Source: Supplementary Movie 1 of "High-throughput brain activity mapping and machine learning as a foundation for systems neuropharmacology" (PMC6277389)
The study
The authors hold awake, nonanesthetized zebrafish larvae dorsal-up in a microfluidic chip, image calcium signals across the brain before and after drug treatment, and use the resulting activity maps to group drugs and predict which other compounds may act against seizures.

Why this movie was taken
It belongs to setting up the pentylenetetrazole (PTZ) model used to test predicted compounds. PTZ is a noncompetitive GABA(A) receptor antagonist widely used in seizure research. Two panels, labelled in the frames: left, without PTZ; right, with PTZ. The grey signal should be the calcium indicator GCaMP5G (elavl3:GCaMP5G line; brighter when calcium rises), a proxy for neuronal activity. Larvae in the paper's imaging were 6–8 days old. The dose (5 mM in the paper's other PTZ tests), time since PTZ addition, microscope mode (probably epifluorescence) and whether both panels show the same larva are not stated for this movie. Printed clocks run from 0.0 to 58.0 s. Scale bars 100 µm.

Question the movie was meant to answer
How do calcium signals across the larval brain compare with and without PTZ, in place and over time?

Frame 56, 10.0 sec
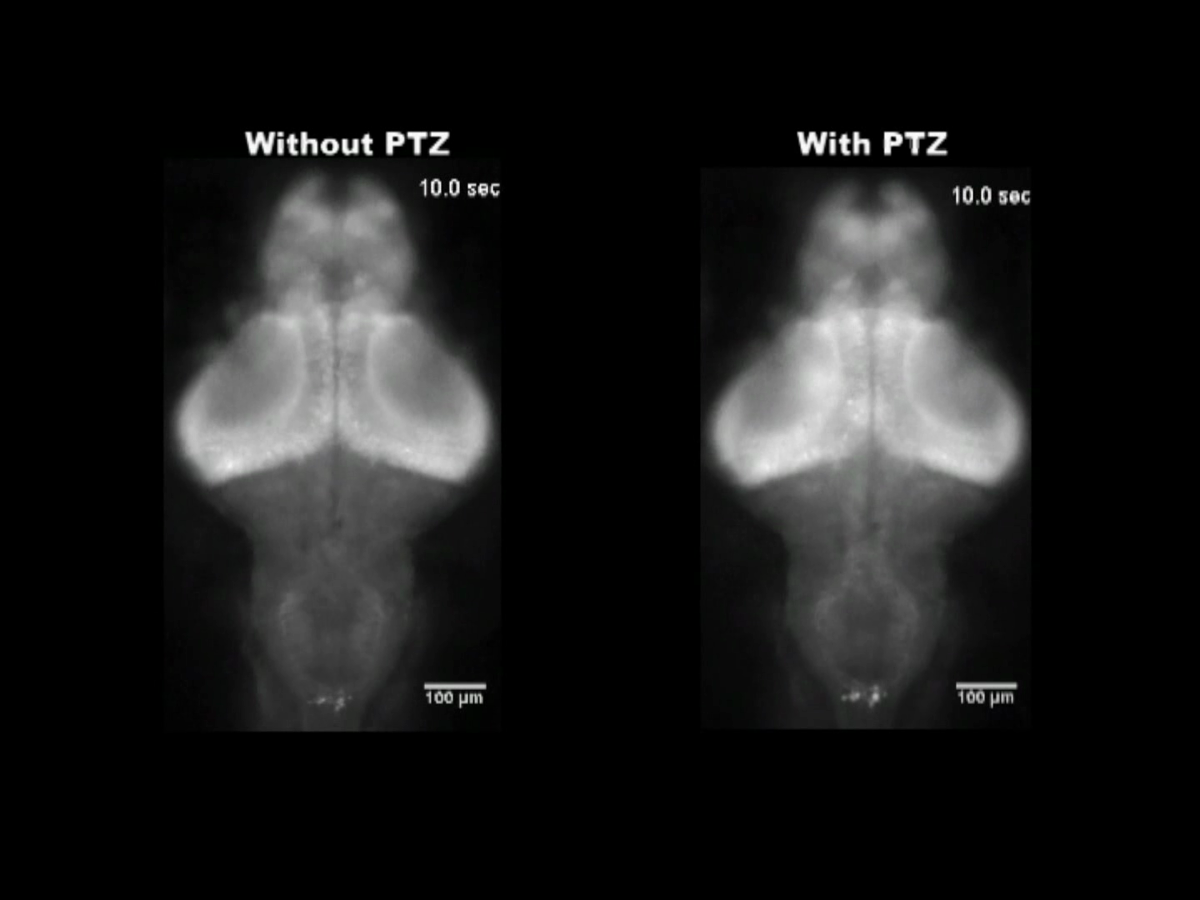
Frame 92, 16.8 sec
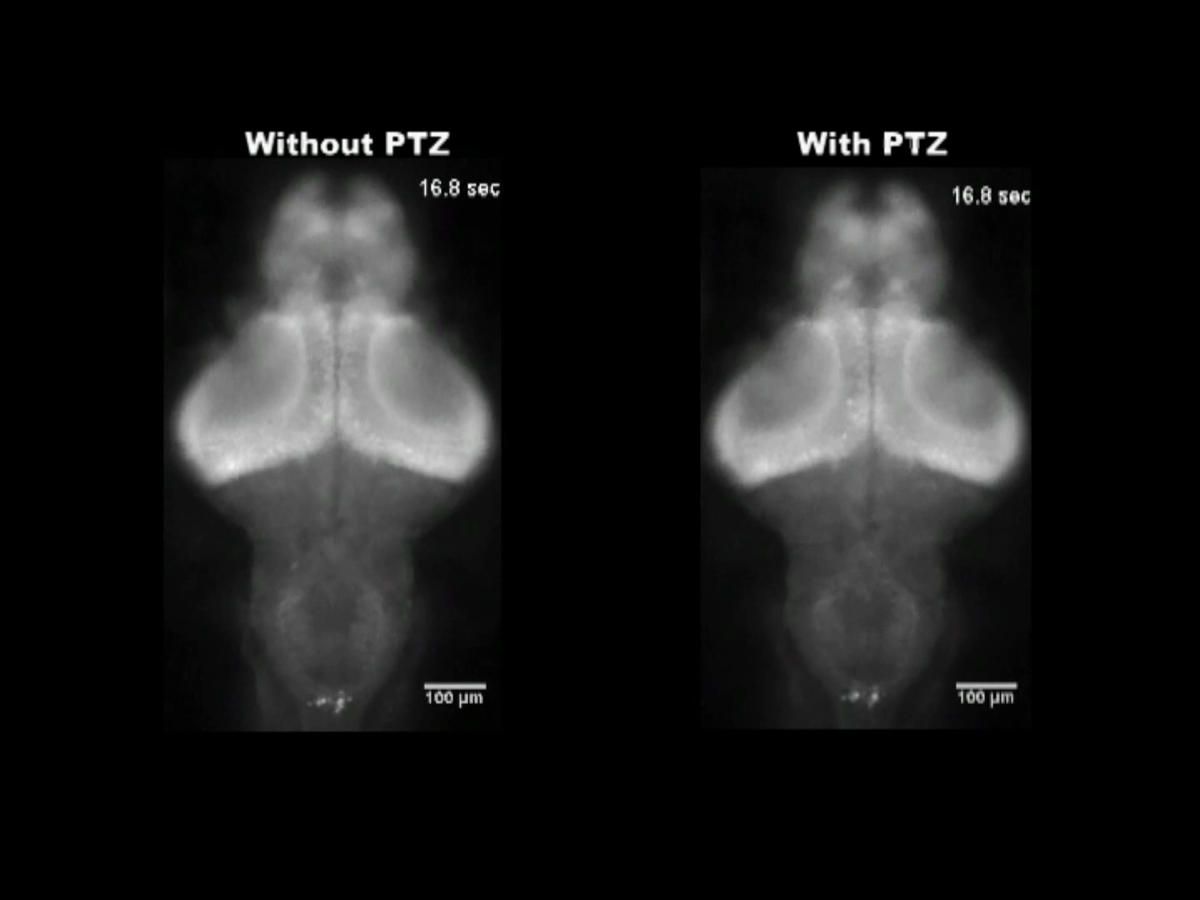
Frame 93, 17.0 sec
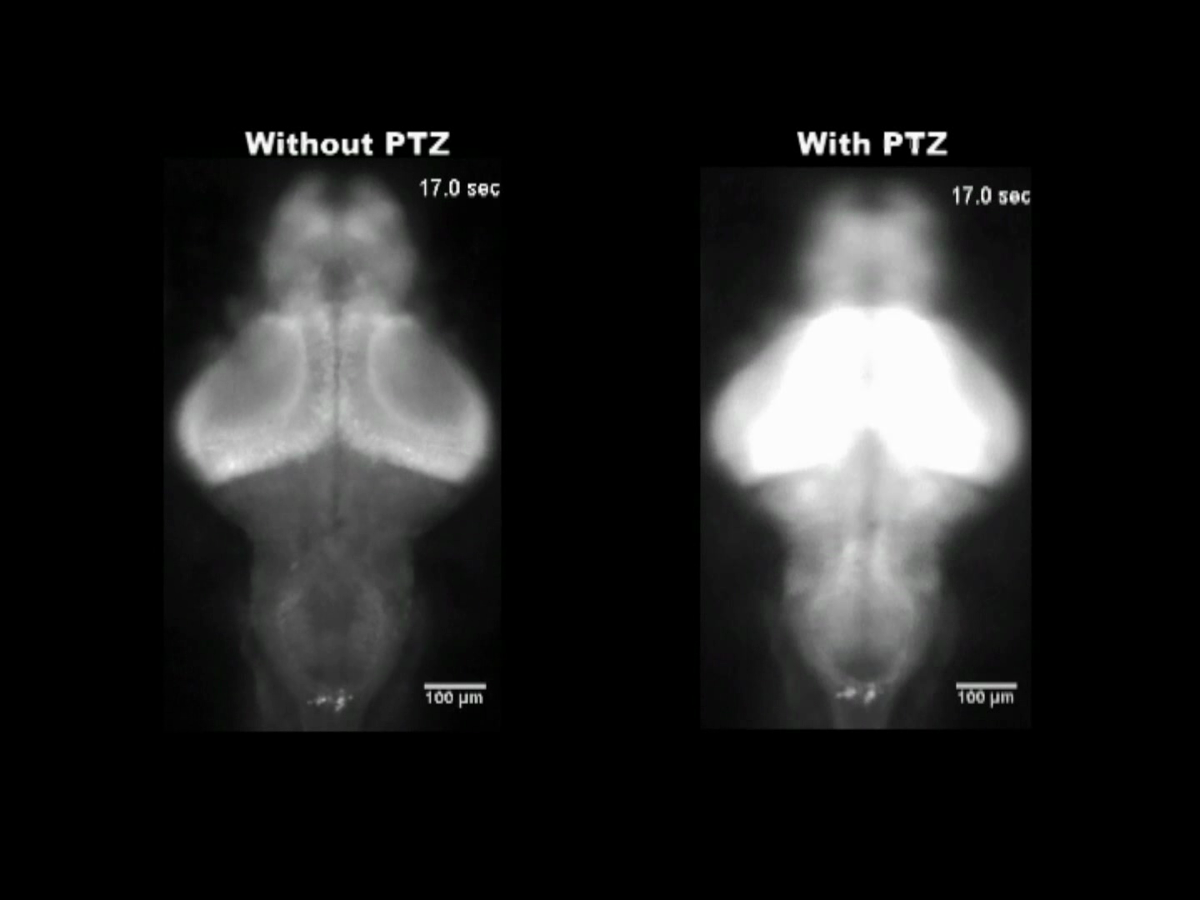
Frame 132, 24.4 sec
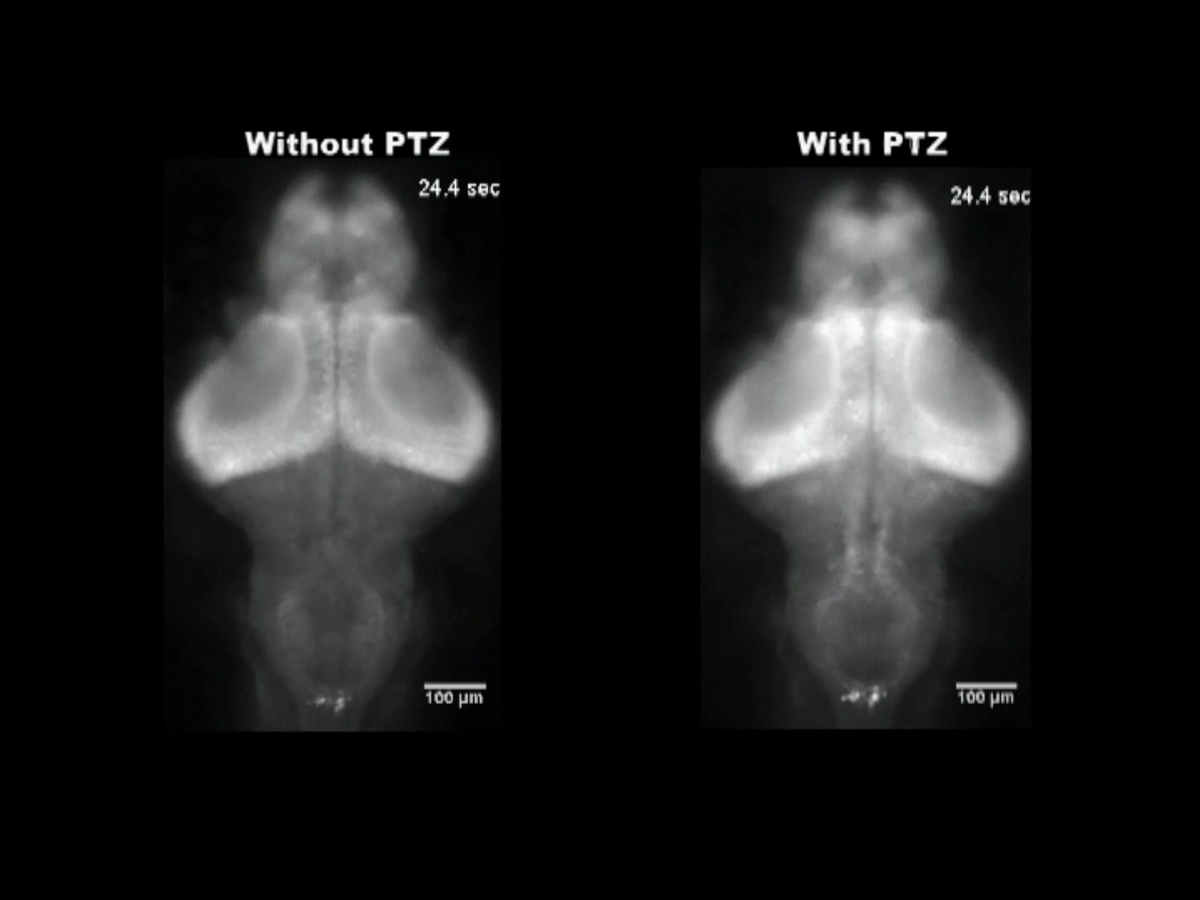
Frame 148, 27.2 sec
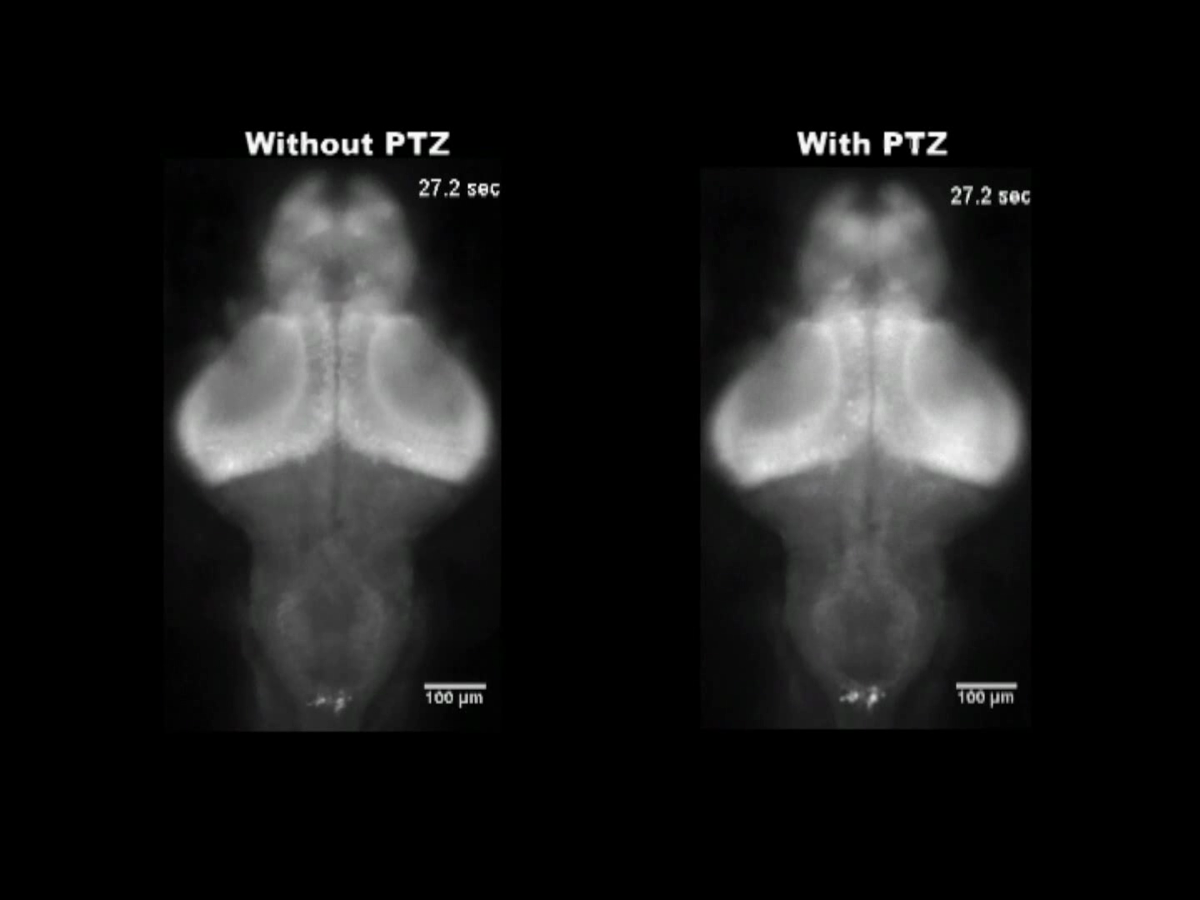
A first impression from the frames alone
A second hindbrain volley recurs about 2 to 3 s into every discharge. Seen, using the note measurements: cerebellum and lateral medulla brighten again at 4.6, 19.6, 29.6, 41.2 (slightly) and 52.8 s, roughly 1.8 to 3 s after the onsets at 2.8, 17.0, 27.4, 38.6 and 50.0 s. The 41.2 s volley coincides with forebrain takeover. Passive calcium clearance should only fall. Inference: discharges may have two phases, an initial synchronous burst followed by a later volley, and the second phase may be the window in which the forebrain can be recruited. Small head movements could contribute, especially near 29.4 s.

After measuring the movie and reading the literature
Seizure bursts re-ignite the sides of the hindbrain
In one PTZ-treated zebrafish larva, the edges of the hindbrain brightened again at least twice after each of five whole-brain seizure bursts began, in a pattern different from the opening burst and often alongside small jerks that could explain part of it.

What would settle this is missing: no electrical or motor-nerve trace, no paralysed larva, no second calcium movie. What follows is one larva and five discharges.

In 5 of 5 discharges the sides of the hindbrain brighten again after onset. At the reader's times lateral medulla rises 7 to 33% in one sample, against resting variation of 0.4%, and these regions are not saturated.

There is not one second volley. Of 112 plateau steps, 12 rise clearly on both sides, and 11 of the 12 match a template built from the other discharges (r 0.64 to 0.91); the one at 39.4 s does not. Volleys fall 1.0 to 4.6 s after onset, at least two per discharge counting a weak one at 42.2 s. This looks like a train of bursts rather than two phases. The map is also distinct: paired wings from lateral cerebellum to a patch at the edge of the medulla, whereas onset maps correlate only 0.26 to 0.56 with it.

Several measurements speak against a clean neural volley. Blur and flank changes are larger near volleys. Flank movements just before four volleys come with small dips, so part of the step may be rebound. A sideways shift partly resembles the 19.6 s map. The largest downward steps show the inverted pattern, and brightness clearly outlasts the step by 0.6 to 1.0 s, with no next volley intervening, only at 4.6 and 29.6 s.

Other measurements favour calcium. The focus pattern learned from 80 non-volley steps matches the wings weakly (r 0.18, 0.26). Strong movements at 17.2 and 18.2 to 18.8 s barely change the lateral signal. The untreated larva shows nothing of this size. I put 65% on a real calcium rise and 30% on movement or tilt. Whether the brain drives the jerk or the jerk excites sensory territory is untested, and the nuclei are inferred from position.

The forebrain window is not supported: forebrain rose 24% at one of 11 volleys and under 4% at the other ten.

The source paper does not report this; Fig. 6f is too compressed and Supplementary Fig. 16 is behaviour only. The nearest work, PMC6424556, already shows multi-spike discharges within one calcium event, and PMC5465210 ties caudal peaks to convulsive movement. What remains is the repeated lateral map: a modest lead, best tested in a paralysed larva with motor-nerve recording.

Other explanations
(a) Movement, tilt or focus making the lateral hindbrain look brighter: about 30% as the main cause. For: excess blur and flank change near volleys, pre-volley dips, short rises. Against: shared map, weak empirical focus match (r 0.18, 0.26), and movements without the pattern. Least excluded for the smaller steps and for 19.6 s.
(b) Light spill from saturated tectum: about 3%. Medulla steps of 7-33% come with -3 to +6% in unsaturated tectal neuropil.
(c) Compression, repeated frames or display: about 2%. Steps were taken between different clock readings.
(d) If real: central reburst versus sensory feedback from the jerk. Untested; 0.2 s sampling cannot order them. A vestibular or lateral-line identity is inferred from position only.
(e) The reader's forebrain window: 1 of 11. Forebrain rose 23.9% at 41.2 s and -0.7 to +3.7% at the other ten. Not supported as a rule.
(f) The reader's two-phase model: counts favour several volleys, at lags 1.0-4.6 s.

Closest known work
Nearest: PMC6424556 (opened, passages). PTZ larvae, calcium imaging with field potential: long-duration multi-spike ictal-like discharges coincide with large calcium transients synchronous across regions. Same: several bursts within one calcium event. Left as new: the repeated late lateral-hindbrain map, not described in the passages read.
PMC5465210 (opened, passages): widefield GCaMP6s with free tail; large caudal peaks accompany tail movement; 15 mM PTZ gives clusters of closely spaced spikes over about 5 min. Same: caudal activity tied to convulsion. Differs: much slower clusters; medulla is one region.
PMC9139036 (opened, passages): regional PTZ peaks and connectivity; no such pattern in the passages read.
PMC6124808 (opened, passages): light-sheet PTZ with hindbrain divisions; spectra, not volley order.
PMC9514119 (opened, passages): eaat2a mutant seizures spreading hindbrain to forebrain over seconds.
PMC13550772 (opened, passages): post-ictal hindbrain responses.
PMC8530527 (opened, passages): lateral-line feedback in swimming; background for rival (d).

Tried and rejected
Clock strip first cropped badly, redone. Image-difference duplicate removal missed repeats, so steps use the clock. High-pass movement index was dominated by compression; flank, sharpness and spot measures replaced it. The projection detector also fires on discharge onsets (r 0.43-0.58), on weak PTZ steps (10-18 SD) and on six control steps (9-15 SD), so low scores were not counted. My earlier claim that 41.2 s outlasts its step failed in absolute brightness (4.640 before, 4.632 later), though its lateral/medial ratio stays raised. Frame 212 failed the pattern test and is not counted. 'Single volley at 2-3 s' and 'forebrain window' rejected on counts.

